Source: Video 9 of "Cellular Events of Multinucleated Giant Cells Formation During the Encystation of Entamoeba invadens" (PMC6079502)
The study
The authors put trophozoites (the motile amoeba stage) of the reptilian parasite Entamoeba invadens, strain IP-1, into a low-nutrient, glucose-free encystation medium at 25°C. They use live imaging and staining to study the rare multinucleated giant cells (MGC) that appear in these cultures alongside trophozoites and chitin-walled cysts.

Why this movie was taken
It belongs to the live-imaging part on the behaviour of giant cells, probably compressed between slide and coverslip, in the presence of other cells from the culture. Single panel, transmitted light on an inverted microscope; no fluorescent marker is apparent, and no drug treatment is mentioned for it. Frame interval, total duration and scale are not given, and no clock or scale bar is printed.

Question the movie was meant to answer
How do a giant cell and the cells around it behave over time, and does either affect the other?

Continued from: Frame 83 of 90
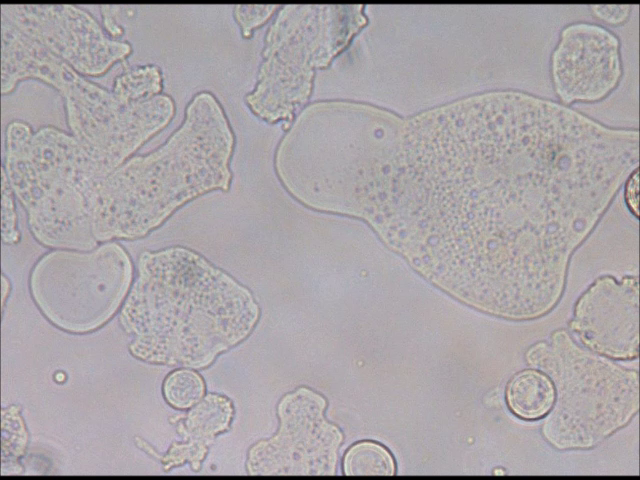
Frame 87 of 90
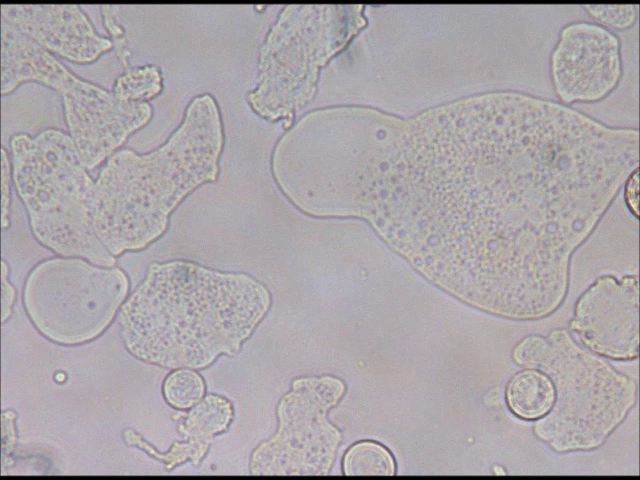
The trophozoites crowding the severed fragment are sorting themselves out as separate cells. The large cell draws back its lobe, and the cleft between it and the companion opens into a three-way gap bordered by the granular cell. Below the gap, a boundary between the granular cell and the companion can be traced to the fragment. That resolves the local fusion I left open: the faded junction was overlap or tight apposition.

The granular cell slides a clear, tapered tongue between companion and fragment, and the companion's front lifts off. The fragment's dent shallows and its bulk rounds outward, probably by cortical tension as the load changes, leaving a corner at the tongue's tip. It remains sealed, with no pseudopod of its own.

The lower trophozoite pushes a blunt lobe toward the giant while keeping contact with the small cyst-like cell, but stays well short of it. The giant's clear lobe narrows from above and advances slightly, again fitting weak contraction without migration or pursuit of the fragment.

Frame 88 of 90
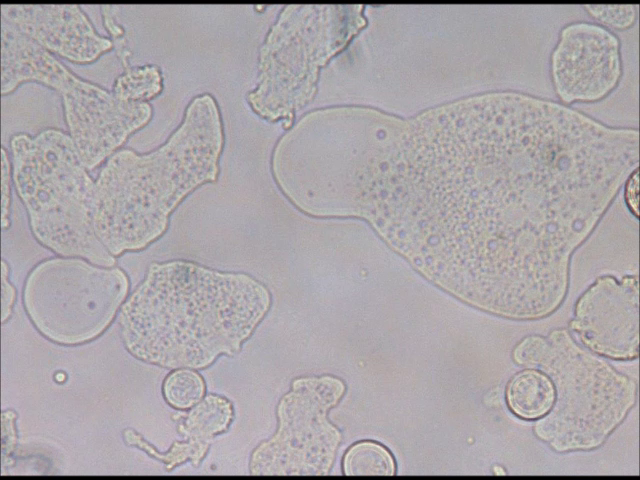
Neither the giant cell nor its neighbours changed over this step, because the movie is still holding the previous image. Even the giant's fine granules and vacuoles keep their positions, and the granular cell's clear tongue, the companion's front and the dented fragment hold the same outlines. Each image in the film is held for several frames, so this is a repeat rather than every cell pausing together. It says nothing about whether the giant's weak contraction has stopped, or whether the fragment's shape has settled.

The standing picture still supports the earlier reading: the giant's cut end is a smooth, closed lobe, and the fragment is a sealed piece of cytoplasm, held apart from it by trophozoites and open medium, with no sign of rejoining.

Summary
*Entamoeba* crawls by contracting an actomyosin cortex, which pushes pressurised cytoplasm out as lobes. Trophozoites do this coherently here, while the giant cell reshapes without travelling. The times are frame numbers, because no time scale is given; the film contains only 21 distinct images, most held for four or five frames, so motion between them is unseen. At frames 1–23 the giant pushes and retracts arms around its neighbours. Its broad, organelle-poor lobe barely advances, and vacuoles inside it drift toward the neck. At frames 27–44 trophozoites press into that lobe from below and above, and its tip moves forward about three to five times farther per image than before. It yields like a soft sac, thinning to a waist and swelling at both ends. Between frames 44 and 49 the companion trophozoite crosses the waist, and the lobe's end becomes a separate, closed piece. By frame 53 both cut ends round up without leaking, so the membranes have probably resealed. At frames 57–87 trophozoites push, dent and squeeze the fragment away, while the giant stays in place and shows only weak contraction of its own. Frame 88 repeats the image of frame 87.

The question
The movie answers this partly. Neighbours clearly affect the giant: frames 27–44 show them indenting its lobe, and frame 49 shows the lobe's end cut off with a trophozoite lying across the gap. This fits cytofission assisted by 'midwife' trophozoites, a role known from dividing *E. invadens* [PMC6562445], in giants that are known to split when confined [PMC10543420]. In another giant from this study the halves crawl apart and draw a long thin bridge before it breaks. Here no such bridge forms and the granules in the giant's body hardly move, which favours the neighbour as the cutter. Active constriction by the giant may still have helped, and the moment of severing falls between two images. When the companion leaves (frames 61–70), the giant's flank smooths out and the giant does not pursue its fragment. The giant's effect on its neighbours is less clear. Trophozoites move toward it in frames 10–36 but also turn away, so crowding explains this as well as attraction. In dividing *Dictyostelium*, midwife cells appear to meet the cell by chance and be carried to the furrow by cortical flow [PMC6562445]. I saw no proven fusion or engulfment; borders that faded later reappeared (frames 57, 74, 87). With one giant, no control and no time scale, I cannot say how typical this is.

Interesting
1. The fragment stays sealed but makes no convincing pseudopod (frames 49–88), and where its outline could be traced (frames 61–83) its projected area stayed constant within about 2% while its shape changed. It may be an anucleate piece lacking what is needed to polarise, which is plausible because giants share out nuclei unevenly [PMC10543420], or simply be confined by its neighbours. I am confident about the passivity, but not about the missing nucleus. DNA and F-actin staining, plus isolating the fragment and following its survival, would test this.

2. The giant's lobe stays largely free of granules, and after the cut its stump is still clear at frame 88, whereas trophozoite blebs fill with granules within a few images (27–36). Vacuoles inside the lobe even drift toward the neck as its front advances (frames 1–31), so the lobe is not simply waiting to be filled. A persistent cortical or gel barrier, or flattening that excludes organelles, could explain this. I am moderately sure of the contrast. Imaging F-actin and cell height, with and without compression, would separate the two.

3. Away from the giant, a trophozoite flanks a cyst-like cell on several sides (frames 70–88). This could be attempted phagocytosis or crawling around an obstacle. I have low confidence in either. Chitin staining with three-dimensional membrane imaging, and inert beads for comparison, would help.

